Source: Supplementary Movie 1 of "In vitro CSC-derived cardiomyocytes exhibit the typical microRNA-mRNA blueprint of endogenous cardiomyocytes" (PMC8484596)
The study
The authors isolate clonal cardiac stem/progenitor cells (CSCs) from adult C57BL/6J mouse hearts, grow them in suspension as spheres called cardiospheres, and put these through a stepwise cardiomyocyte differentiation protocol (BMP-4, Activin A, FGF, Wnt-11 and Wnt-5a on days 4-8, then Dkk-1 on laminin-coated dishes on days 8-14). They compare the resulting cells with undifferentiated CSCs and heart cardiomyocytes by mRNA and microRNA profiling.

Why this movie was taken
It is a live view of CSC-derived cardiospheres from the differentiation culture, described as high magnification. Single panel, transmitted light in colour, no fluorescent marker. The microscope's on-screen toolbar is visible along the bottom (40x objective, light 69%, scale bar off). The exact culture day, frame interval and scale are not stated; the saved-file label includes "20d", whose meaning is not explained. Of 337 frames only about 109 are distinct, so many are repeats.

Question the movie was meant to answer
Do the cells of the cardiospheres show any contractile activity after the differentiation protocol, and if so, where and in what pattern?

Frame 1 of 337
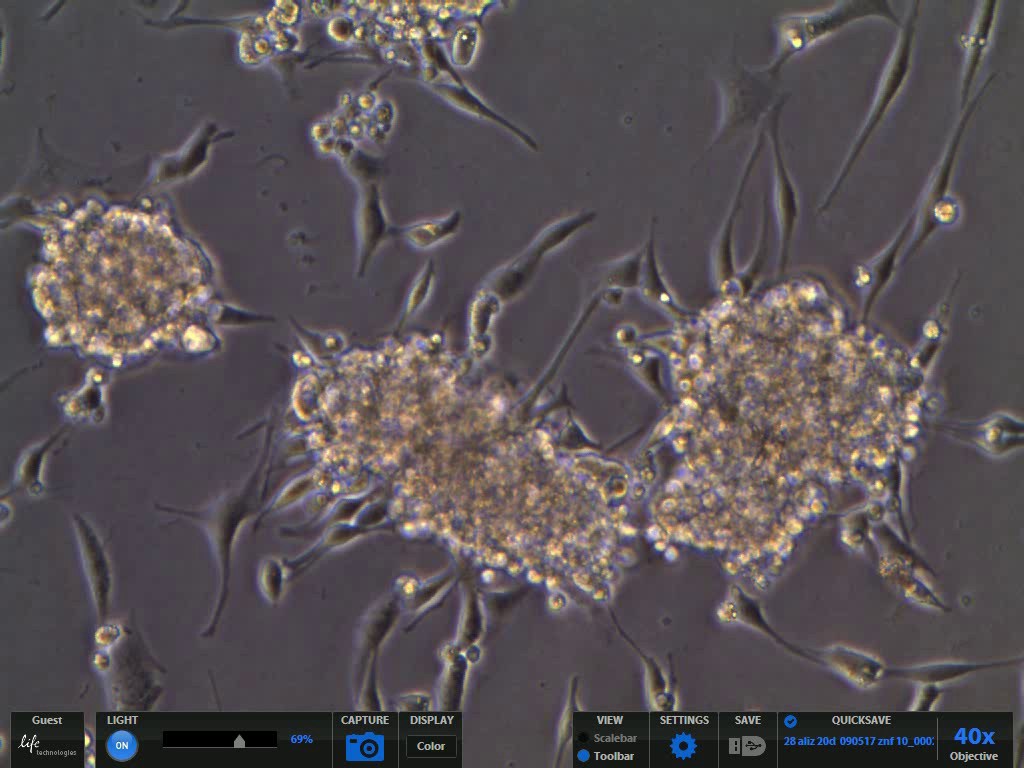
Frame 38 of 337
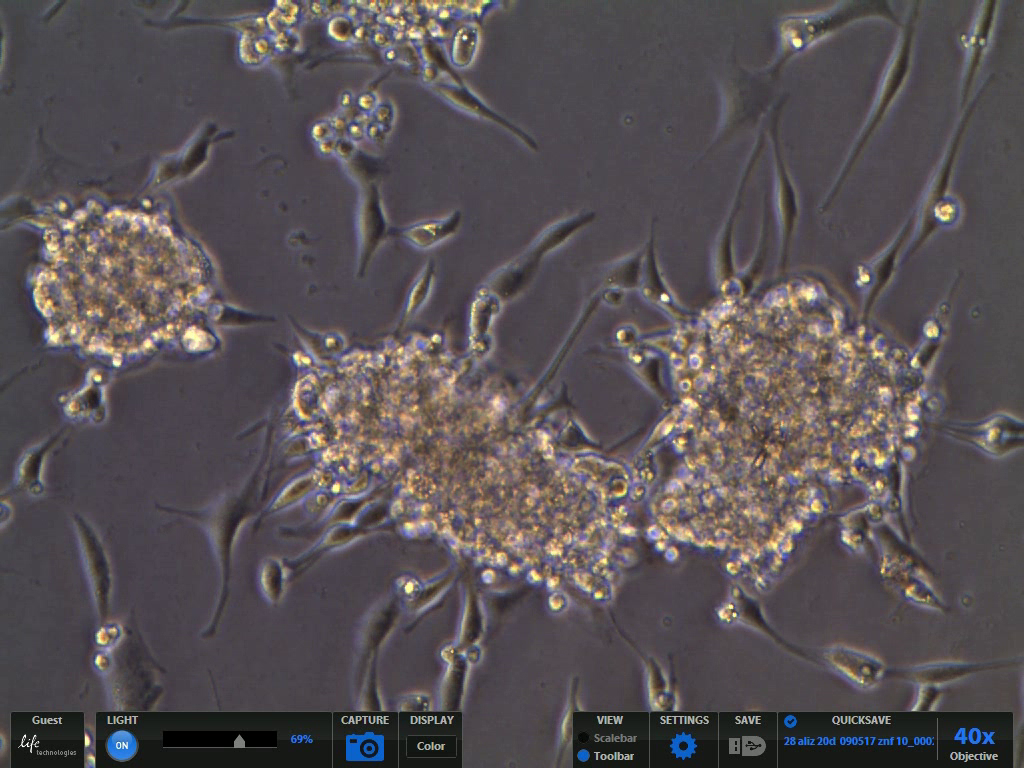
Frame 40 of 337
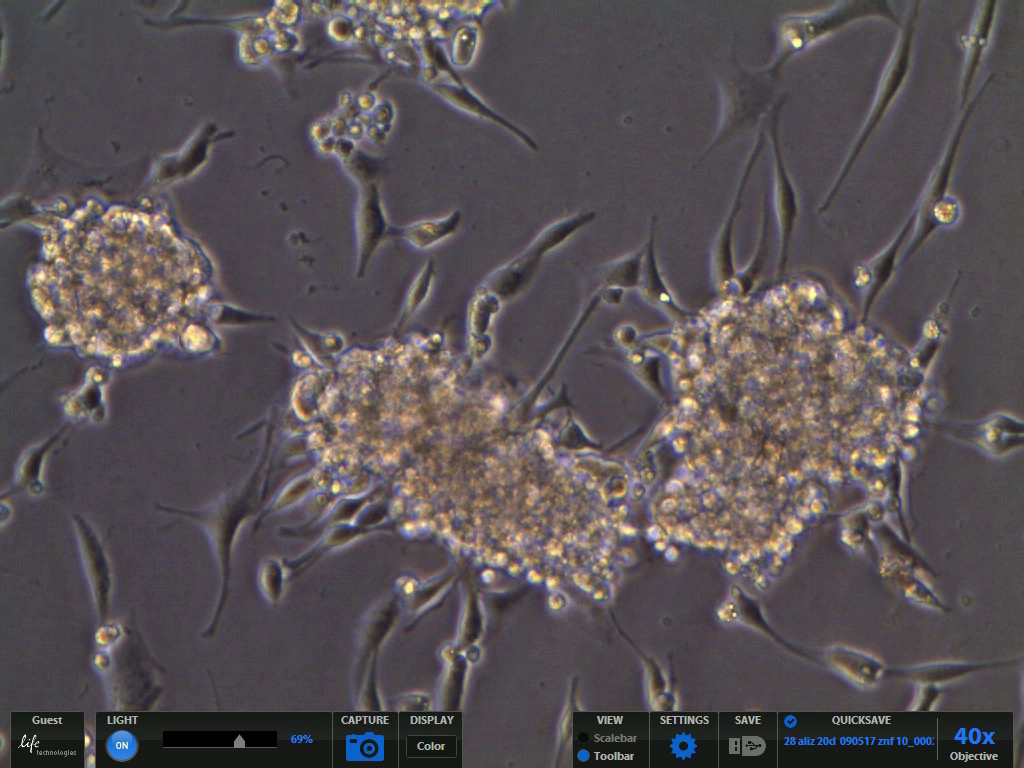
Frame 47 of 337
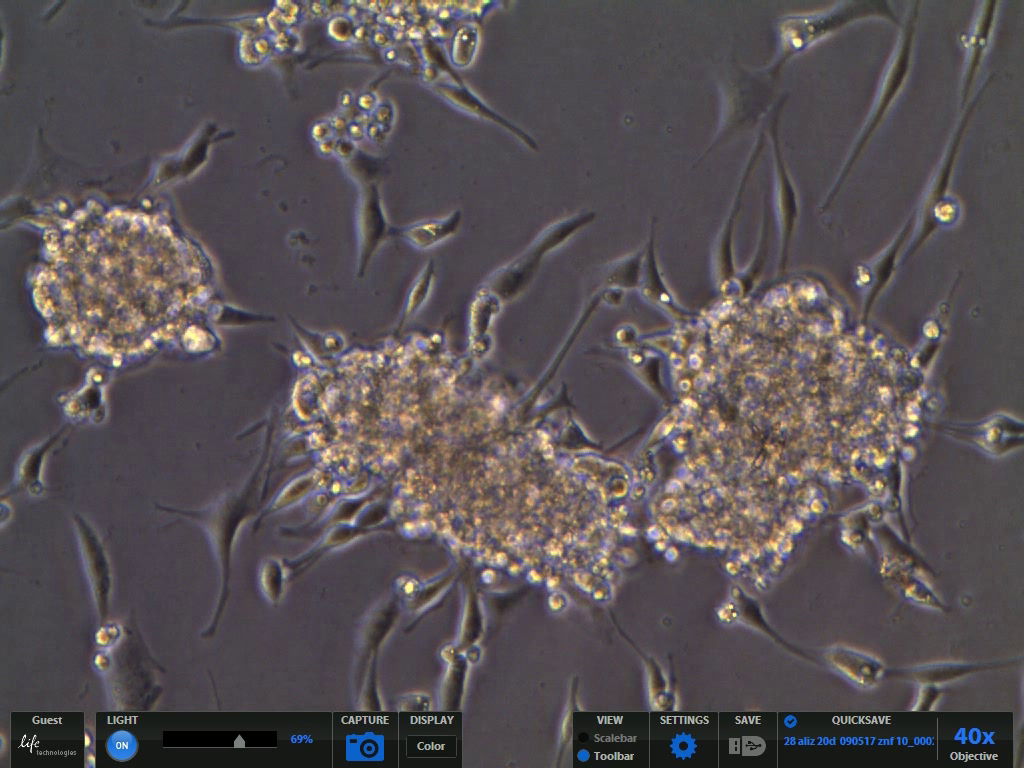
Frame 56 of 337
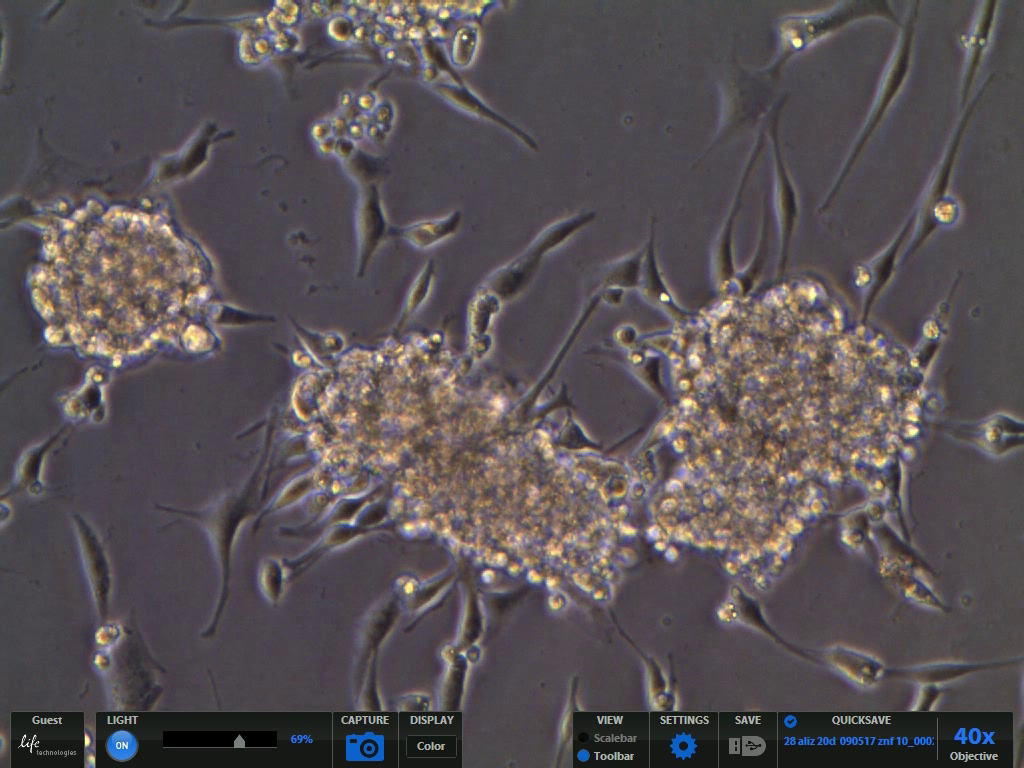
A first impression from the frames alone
Cardiospheres described as beating show no movement of their own. In the frames, each sphere keeps its outline, its gap to the neighbour and its anchored processes. It shifts only when unconnected cells level with it shift too. Cardiomyocytes shortening in a coupled mass should displace the sphere relative to those cells, with the largest movement near the source. The differentiated cells may therefore be electrically quiet, too few, poorly coupled, or short of organised sarcomeres, even if their RNA profile is cardiac. That possible gap between transcriptional and mechanical maturity is an inference. Only about a third of the frames are distinct, so brief or buried twitches remain possible.

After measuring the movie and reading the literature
"Beating" heart spheres only shake with microscope
In the one video offered as proof that heart stem-cell spheres beat, the flicker in all three measured spheres is shared almost perfectly by separate cells at the same image height, as expected from vibration seen by a line-by-line camera, and no beat of a whole sphere could be measured.

What cannot be tested comes first: there is one movie, one field, no control and no time base, and the vibration was not measured independently. Three spheres could be measured.

The paper says that clonal mouse cardiac stem cells become rhythmically beating cardiomyocytes at day 10, and cites this movie. The first reader saw spheres that move only when unconnected cells beside them move. The pixels bear this out.

What flickers is focus, not shape: bead centres switch between blue and white, and median drift is under 0.15 pixel. The flicker forms horizontal bands through spheres and single cells alike. All 126 blocks in the three spheres follow background at the same image height, with R2 of at least 0.93, as well as background predicts itself. Sixteen of 16 blocks over separate-looking cells match the spheres at their height at 0.967 or better. Yet top and bottom of the right aggregate correlate at only 0.25. A contracting syncytium should agree with itself and differ from its neighbours; here it is the reverse. Height-dependent timing shared by every object fits vibration in a camera that reads line by line, as described for other cameras; that mechanism is inferred.

Does beating hide underneath? After subtraction, sphere-wide edge movement has an SD of 0.01-0.02 pixel, and no frame stands out. Artificial 0.1-pixel twitches were recovered in all three spheres, and rare ones in the right sphere were found in 4 of 4 frames.

Some results go against a clean answer. A coherent residual survives, and although mostly shared by height, it holds together within spheres somewhat better than with background. The middle and right aggregates, nearly touching, share residual strain at r = 0.83, at 0.01-0.02 pixel. Leftover vibration is likelier, since they share image rows, but a minute coupled movement is not excluded. Nor are single-cell twitches below about half a pixel, and about two thirds of frames are repeats.

The observation is confirmed for these three spheres. The interpretation, quiet, sparse, uncoupled or sarcomere-poor cells, cannot be judged. Troponin and myosin are shown in fixed cells; other spheres may beat; the label '20d' lies beyond the 14-day protocol. No contraction measurement appeared in Figures 1 and 7, Supplementary Figure 1, or the text read.

Doubt about cardiomyogenesis from such cells is old, and a later paper with the same protocol repeats the day-10 claim. What is left as new is the measurement on this movie. A steady fast recording with calcium dye, pacing and a myosin inhibitor would settle it.

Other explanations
1. Coupled beating that shakes the dish. For: authors call it beating. Against: one aggregate's top and bottom rows disagree (|r| 0.25, 0.41) while separate cells at the same row agree (16 of 16 blocks >=0.967). Probability 0.02-0.03.
2. Beats hidden under the vibration. For: repeated frames; shared residual strain r = 0.83 between the adjacent aggregates; coherent residual. Against: that strain is 0.01-0.02 px, no frame exceeds 2.6 robust SD, and injected 0.1 px twitches stand at 6.4-9.7. Sphere-wide >=0.1 px: 0.05. Smaller or single-cell: about 0.2.
3. The spheres beat at other times or the wrong clip was supplied. For: file label '20d' against a protocol ending day 14. Not testable; perhaps 0.4.
4. Torn display frames, not rolling shutter. Against: smooth change with row. Probability 0.1; equally instrumental.
5. Cardiac RNA and protein without working contraction. Fits the stillness; no test here; perhaps 0.4 as the cause.

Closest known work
Nearest: PMC8484596 (source, opened): same movie, opposite claim, no motion measurement found.
PMC10341123 (opened by keyword): CSC spheroids, same DKK-1/laminin protocol; contraction at day 10 'as previously reported'; no motion measurement in the passages found.
PMC2745677 (opened): defends cardiospheres and cites reports that they are fibroblast-like or owe their cardiomyogenesis to retained cardiomyocytes. Same doubt, by markers and lineage tracing.
PMC4846318 (opened; only the abstract returned): c-kit+ cardiac cells are mainly endothelial. Same doubt, by reporters.
PMC10347156 (opened): rolling-shutter vibration varies by row and can be recovered from row blocks; satellite cameras, in-plane motion.
PMC3984432 (opened): image-correlation analysis of truly beating iPS cardiomyocytes, tested on synthetic distortion.
PMC4203354 (listing only): isolated cardioblasts reported to contract.
Left as new: the measurement that this published 'beating' movie carries row-locked instrument motion and no sphere-wide contraction.

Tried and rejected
Dense and global Lucas-Kanade flow: focus change biases local shifts. Block matching: spheres and background seemed to shift oppositely in some rows (frames 26, 66), which could look like contraction; set aside because the focus signal at a row is the same in all objects. Pure cosine of row distance: poor fit. Tile twitch search: the largest residuals lie outside the spheres, but sensitivity is only about 0.5 px. Residual-mode test: did not come out clean; residual coherence is mostly row-shared, but distances were not matched and r = 0.83 between adjacent aggregates is unexplained. First attempt at that run stopped with an error after the block counts. No beat rate or vibration frequency is given because no time base exists. Searches for a critique of this movie found none; they cover titles and abstracts only.

